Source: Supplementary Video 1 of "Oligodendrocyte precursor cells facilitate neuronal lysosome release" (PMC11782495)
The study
The authors examine how the processes of oligodendrocyte precursor cells (OPCs) relate spatially to neuronal cell bodies, and whether neuronal activity affects this, using mouse and human brain tissue and mouse cell cultures.

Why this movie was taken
It is the baseline recording, before any drug, of a primary mouse co-culture; a companion movie follows after clozapine-N-oxide (CNO). Cortical neurons (white) carry AAV8-hSyn-hM3D(Gq)-mCherry, added at 7 days in vitro; the receptor is activated only when CNO is given, and none is present here. OPCs (magenta) were labelled with CellTrace FarRed and added at 12 days; imaging was at 14 days. White shows the mCherry label, not a specific organelle; the paper does not identify the bright white spots. Live confocal imaging, 63x objective, 37 °C, 5% CO2, shallow z-stacks (2–5 µm, 1 µm steps), shown as one panel in a 3D viewer with a grid. Printed clock 0:00:00 to 0:52:35 (h:min:s), 106 frames, about 30 s apart if evenly spaced. Scale bar 3 µm.

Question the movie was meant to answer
Without stimulation, what do OPC processes do over about an hour relative to the neuronal cell body, if anything?

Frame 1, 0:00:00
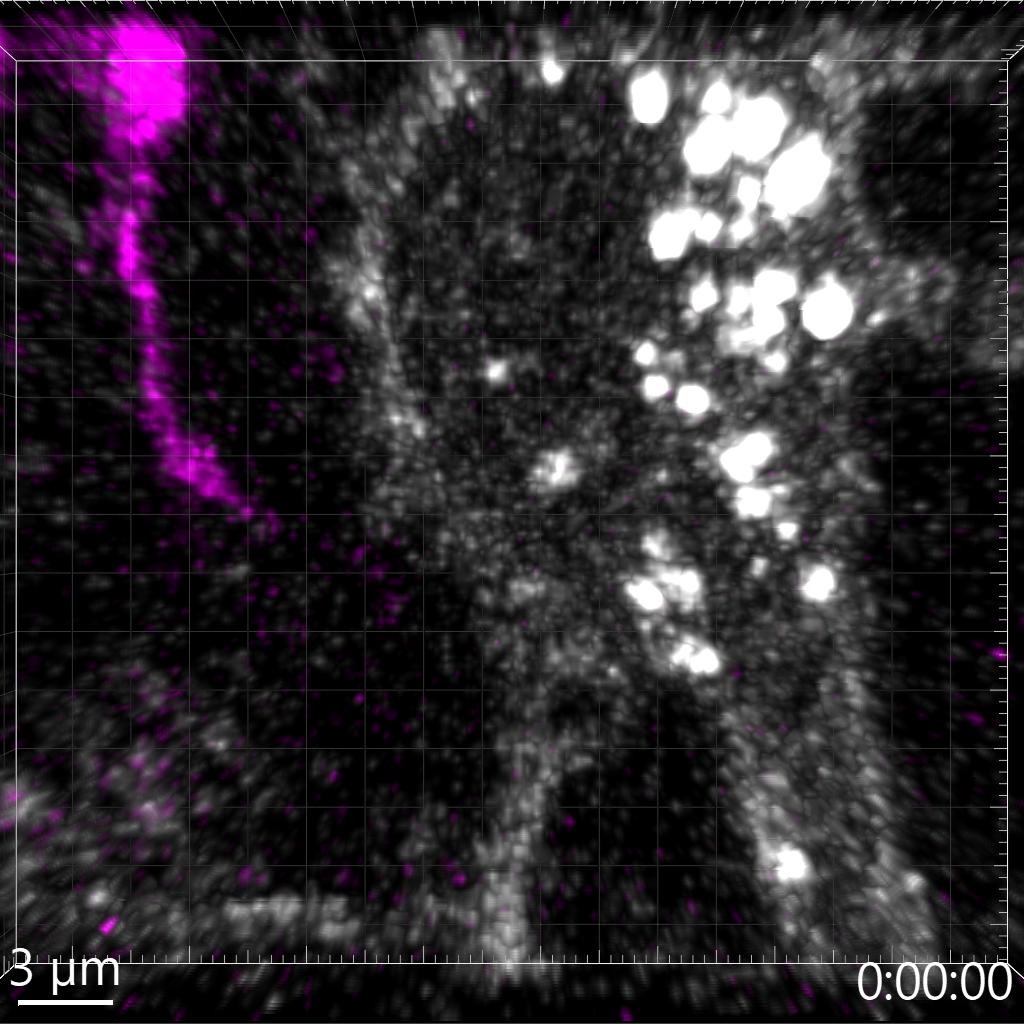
This co-culture pairs a cortical neuron with an OPC, a glial progenitor whose thin, motile processes survey its surroundings and, in other work, receive synaptic input and respond to neuronal activity. The neuron expresses hM3D(Gq)-mCherry, a receptor that signals through Gq and usually raises excitability once CNO binds. Without CNO, the recording tests how far OPC processes wander, extend or retract near a cell body under the culture's own ongoing activity, which is not measured here.

At the start, the OPC sends one slender process, about 12–13 µm long, from a brightly CellTrace-filled swelling at the edge of the field, perhaps its soma or a thick branch. The process runs alongside the neuron, then bends toward it and fades roughly 3–4 µm short of the soma, so no contact is visible, although a very fine, dim tip could escape detection.

The neuronal soma, about 15 µm wide, gives off two neurites at its base. Faint mCherry outlines its margins, as expected for a membrane receptor, and the dimmer interior is probably the nucleus. Intense puncta crowd beside it. Some may be lysosomes, where mCherry cut from fusion proteins can stay fluorescent [PMC3931630], but in the same study's LysoTracker recording only a minority of bright mCherry bodies carry strong LysoTracker, so other compartments or aggregates remain possible. Whether the process is advancing, retracting or stable cannot be judged from one frame.

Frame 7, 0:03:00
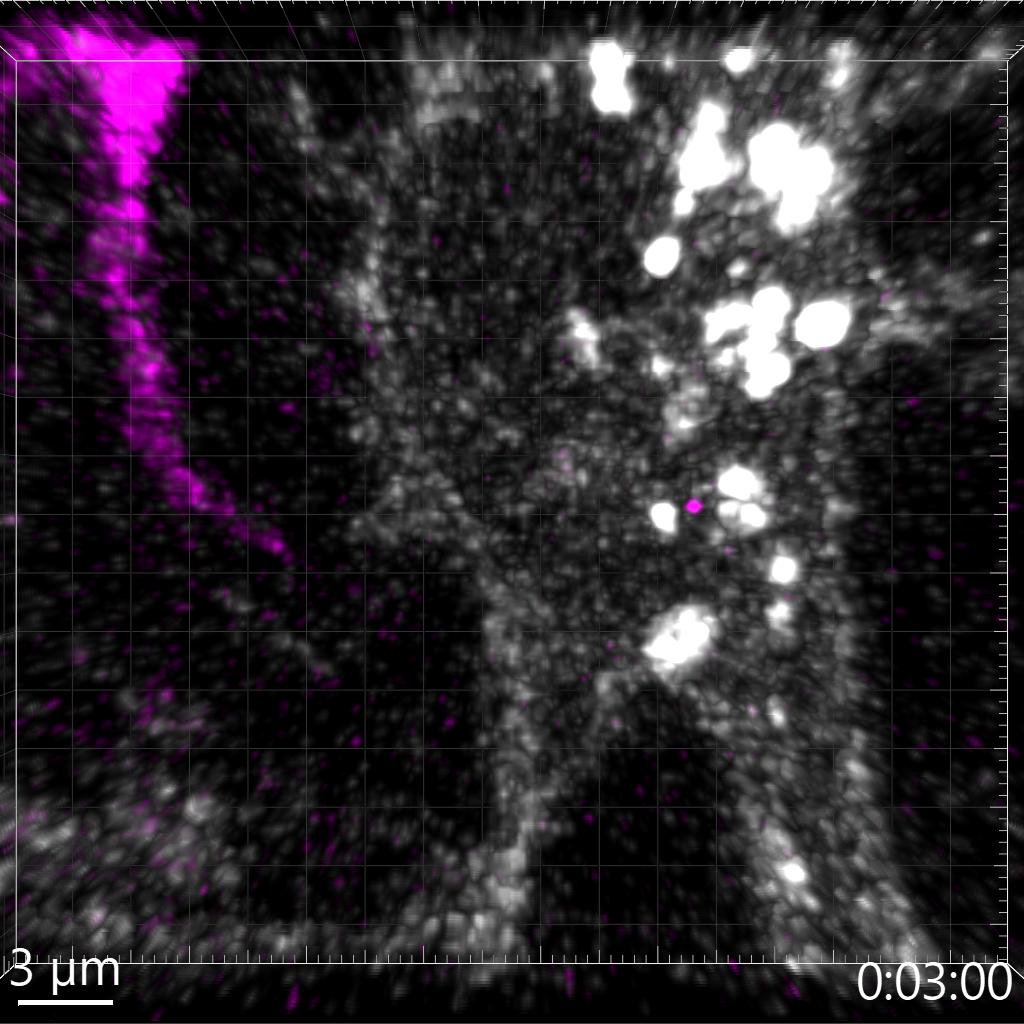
The OPC keeps its process extended beside the soma, and over these three minutes it neither retracts nor reaches the neuron. Its tip sits up to about 1 µm farther along the same path, but part of that shift is shared by the neuron's steadiest puncta, and the rest is close to frame-to-frame variation in a dim tip. A gap of roughly 2–3 µm remains. The OPC's proximal shaft looks broader and its swelling more funnel-shaped, perhaps because cytoplasm or membrane has shifted into the base, though a small focus change could look similar. An isolated CellTrace speck over the soma appears only at 3:00, unconnected to the process, so it is not evidence of contact.

The neuron is busier inside: its mCherry puncta regroup within tens of seconds, and several near the neurite fork gather into one compact cluster by 2:00 that is still together at 3:00. The large punctum at the soma's edge barely moves. This mix of mobile and parked bodies suits vesicle traffic on microtubules, possibly endolysosomal, but clustering does not prove fusion.

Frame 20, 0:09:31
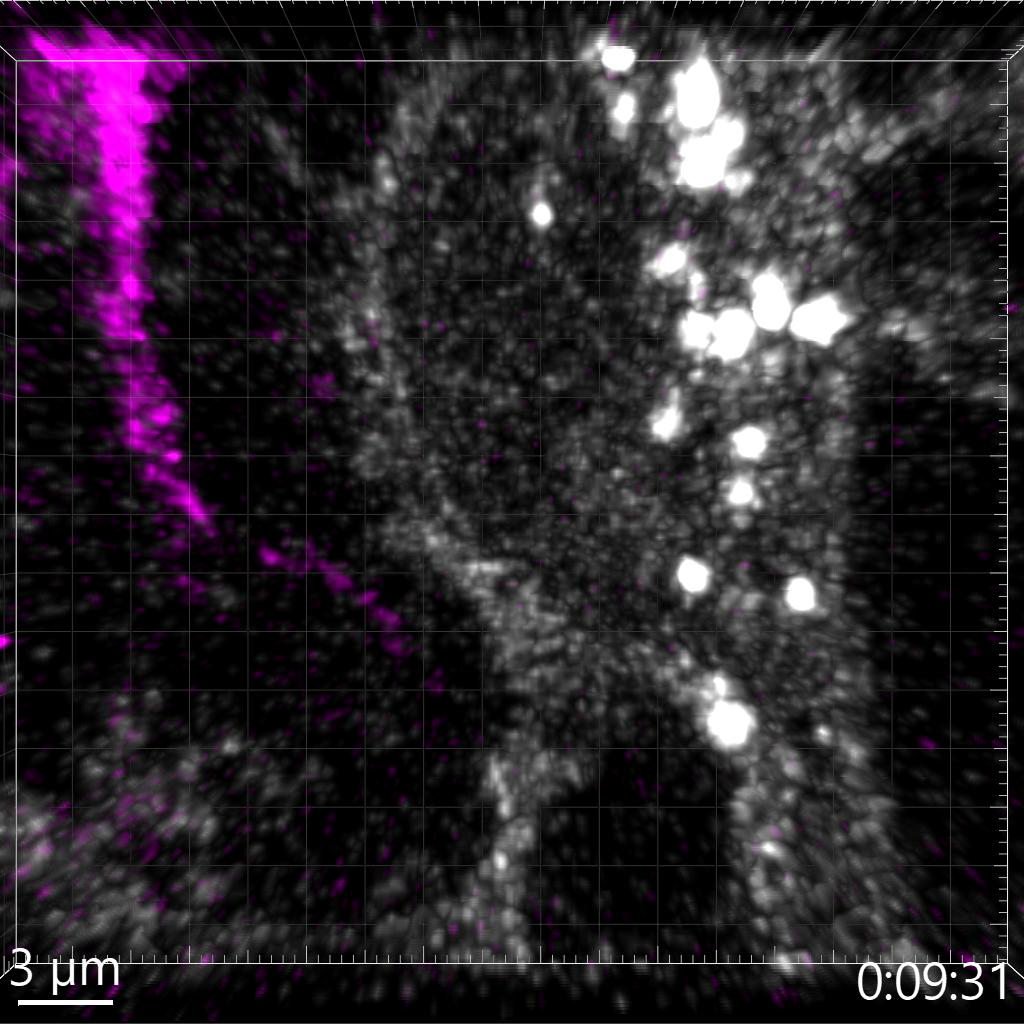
The OPC extends its process and then holds it: the visible CellTrace-filled tip lies about 4 µm beyond its 3:00 position, while the neuron's parked edge punctum has barely moved. Nearly all of the gain comes between about 3:30 and 6:30, at roughly 1.5 µm/min, after which the tip stays within about 1 µm. That pace is plausible for an actin-driven protrusion with a microtubule-supported shaft behind, though neither is labelled. Cytoplasmic dye filling an existing fine filament, or a filament tilting into the z-stack, could also contribute. A break opens at the bend by about 7:00, just after the advance, and is still there at 9:31; since the two segments line up, it is probably a thin or out-of-focus stretch.

The process grows along the soma's flank toward the base of the nearer neurite, still about 2–3 µm away, so unstimulated OPCs can explore near a neuron without visible contact.

In the neuron, the fork cluster separates by 5:00, so it was probably a transient gathering of separate vesicles; one large body now sits at the fork, beside the farther neurite.

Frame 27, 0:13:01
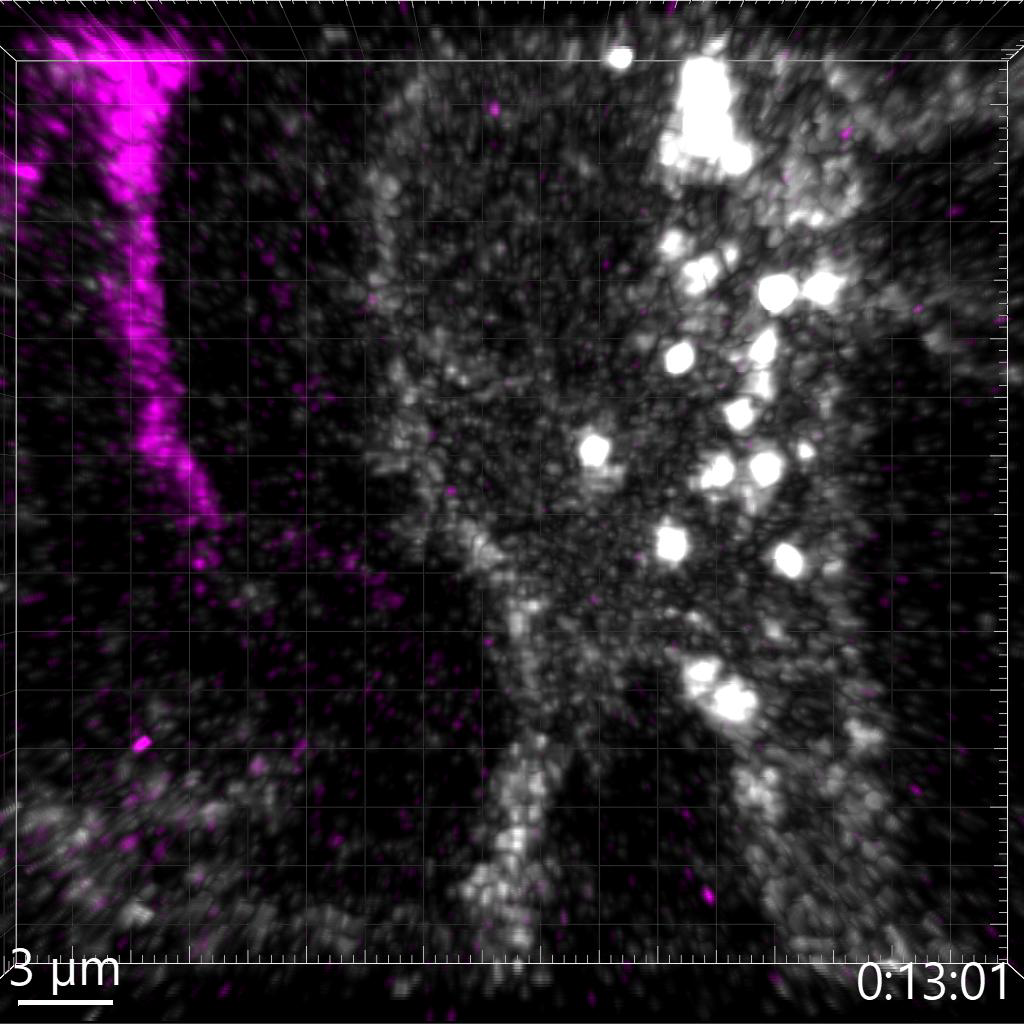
The OPC has stopped gaining ground. Its bright proximal shaft still ends at the same bend, but the dim distal stretch reaches its earlier extent only until about 11:00. By 12:00 it is shorter, and by 13:01 it is reduced to scattered CellTrace specks. The visible end lies 1–2 µm back, but steady mCherry bodies in the neuron shifted by up to about 1 µm in a similar direction, so true retraction would be small. A pause with partial withdrawal, thinning of the filament or tilting out of the shallow stack could all explain the fading. The end is still about 3 µm from the soma, so the earlier advance has not led to visible contact. On the side away from the neuron, a separate CellTrace patch is visible beside the swelling by 12:01, perhaps part of a second process.

In the neuron, mCherry bodies beside the dim interior disperse toward the neurite fork, some apparently by 1–2 µm within a minute, while a neighbouring pair stays put. A punctum appears over the dim interior by 12:01 and is still there at 13:01, probably in cytoplasm above or below the nucleus.

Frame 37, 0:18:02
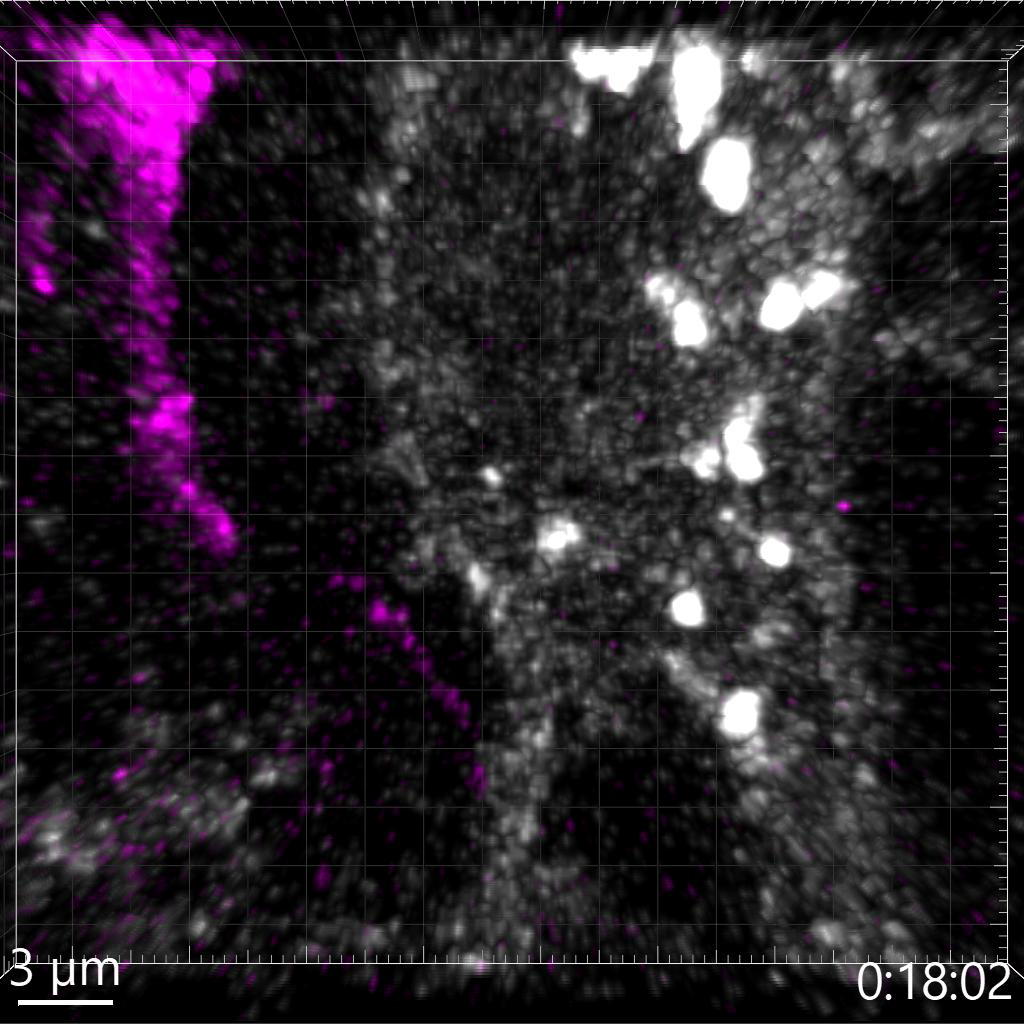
The OPC resumes extending, and its filament now closes on the neuron's nearer neurite. By 14:01 the thin CellTrace-filled stretch is back on its old path, which suggests that most of the fading at 13:01 was thinning or loss of focus rather than retraction. The visible end gains little until about 16:31, then moves roughly 5–6 µm by 18:02, while parked mCherry bodies shift under 1 µm. As the tip leaps forward, the stretch just beyond the bend empties, leaving a gap of about 2 µm by 18:02. A burst of about 3–4 µm/min could be a fast filopodium-like protrusion, probably actin-driven, but the simultaneous loss behind it also fits dye-bearing cytoplasm sliding along a filament already there, or a filament tilting through the stack. Its tip now lies within about 1 µm of the neurite's base in projection, passing the soma rather than turning onto it. This is the closest approach so far, but neither depth nor adhesion is resolved, so contact remains unproven.

In the neuron, the large mCherry mass stretches and separates into two bodies by 17:01, through fission or the parting of neighbours. The punctum over the dim interior fades by 14:01.

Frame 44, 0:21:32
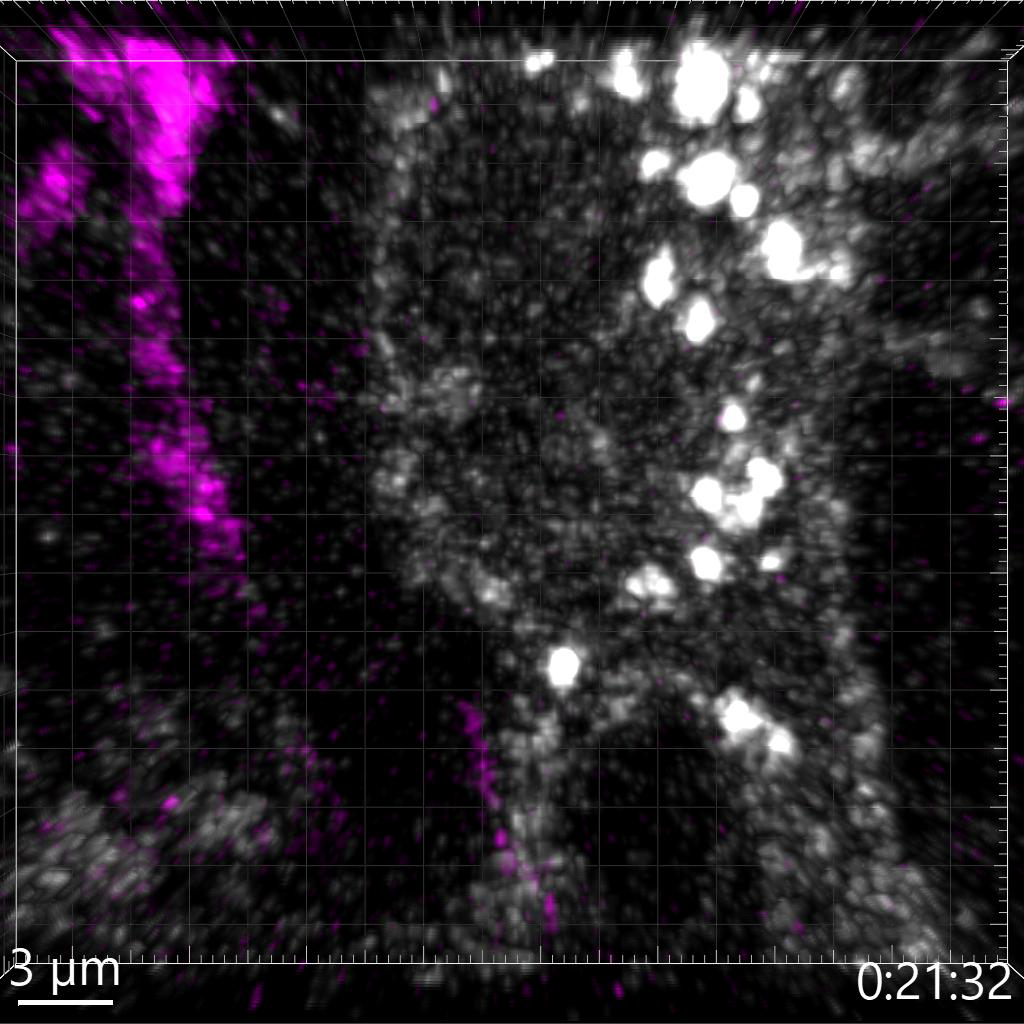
The OPC's thin filament now runs along the nearer neurite and crosses over its outline. Its visible tip lies about 5 µm beyond the 18:02 position, while the mCherry body parked at the fork moves well under 1 µm. The gain comes in steps: forward by 19:02, shorter or dimmer at 20:02, then roughly 2–3 µm farther between 20:32 and 21:02. Meanwhile the gap behind the bend widens from about 2 to 8 µm by 20:32, so the rear end of the visible piece moves outward as fast as its tip. A probing, probably actin-based protrusion can explain the tip, but not the emptying behind it; dye-bearing cytoplasm passing along a thin process, or the process tilting through the stack, would explain both. Since the distal piece stays on the old path, the link is probably thinned or out of focus rather than severed. This is the first overlap with the neuron, but the filament could lie above or below the neurite, so touch or adhesion is unproven.

Beside the OPC's swelling, the patch facing away from the neuron brightens to a distinct body by 21:02, still without a clear connection.

In the neuron, an mCherry body seems to travel about 4 µm from the lower soma to this neurite's base by 19:02, then parks there. Nothing shows that the OPC caused this.

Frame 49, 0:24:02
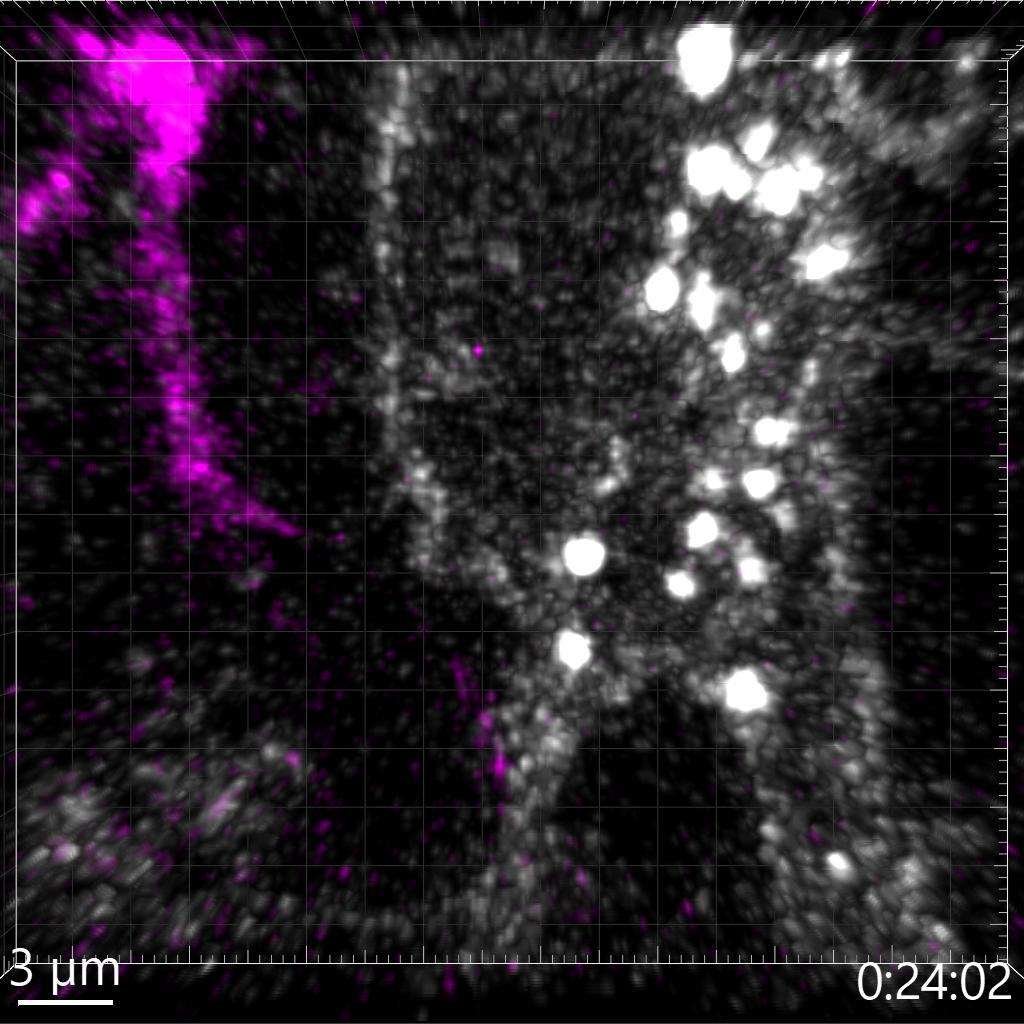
The OPC loses its visible overlap with the neuron, soon after the overlap appeared. The CellTrace-filled filament still crosses the nearer neurite at 22:02, but by 22:32 its distal stretch has broken into faint specks, and it then ends about 4–5 µm short, just outside that neurite's base. Parked mCherry bodies shift only about 0.7 µm in the same direction. Faint specks near the old tip until 23:02 fit thinning or loss of focus as well as fast withdrawal, so any contact was either brief or simply left view.

Meanwhile the thicker shaft changes at its bend: between 23:02 and 23:32 a tapered extension appears, still about 4 µm from the soma at 24:02. It points along the path the filament took before 18:00, so cytoplasm refilling the dim link is likelier than a new protrusion. On the other side of the swelling, the isolated patch stretches by 23:32 into a side branch reaching the field's edge, pointing away from the neuron. The OPC therefore keeps processes in more than one direction without stimulation.

In the neuron, a compact mCherry cluster loosens into separate bodies, while another body brightens in the lower soma from 22:32, either gathering cargo or entering focus.

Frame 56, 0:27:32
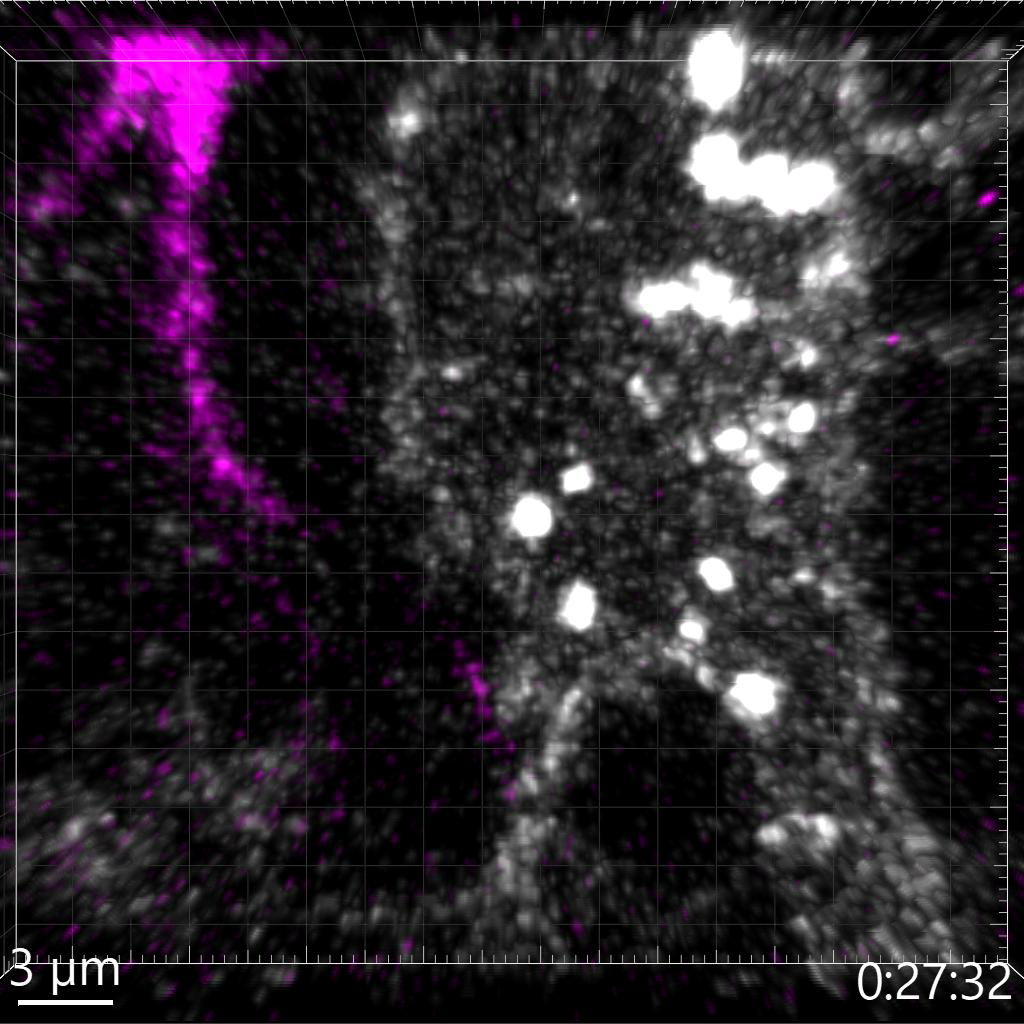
The OPC partly refills the link beyond its bend, then loses most of that gain. After little change until 25:02, the CellTrace-filled extension lengthens by about 2 µm, most clearly between 26:02 and 27:02, bringing its dim tip within roughly 2 µm of the soma margin. By 27:32 it is back near its 24:02 length. It follows the filament's old path, so cytoplasm entering and leaving the thin link fits better than a separate branch; the soma's outline also blurs, so a focus change could hide the tip. Meanwhile, the distal filament stays beside the nearer neurite, which argues that a thin, unseen link still holds it in place. Contact remains unproven.

The side branch away from the neuron joins the swelling by 24:32 and stays visible, though fainter, at 27:32. The thick shaft has also crept nearer: about 6 µm now separates it from the soma's flank, against about 7 µm at 13:00, a slow sideways shift of the OPC, the neuron or both.

In the neuron, two mCherry bodies near that neurite's base each shift about 2 µm back into the soma, one mainly after 26:02, while the fork body stays put. Selective movement favours intracellular transport over cell drift; parking at the neurite's base, as noted earlier, appears reversible.

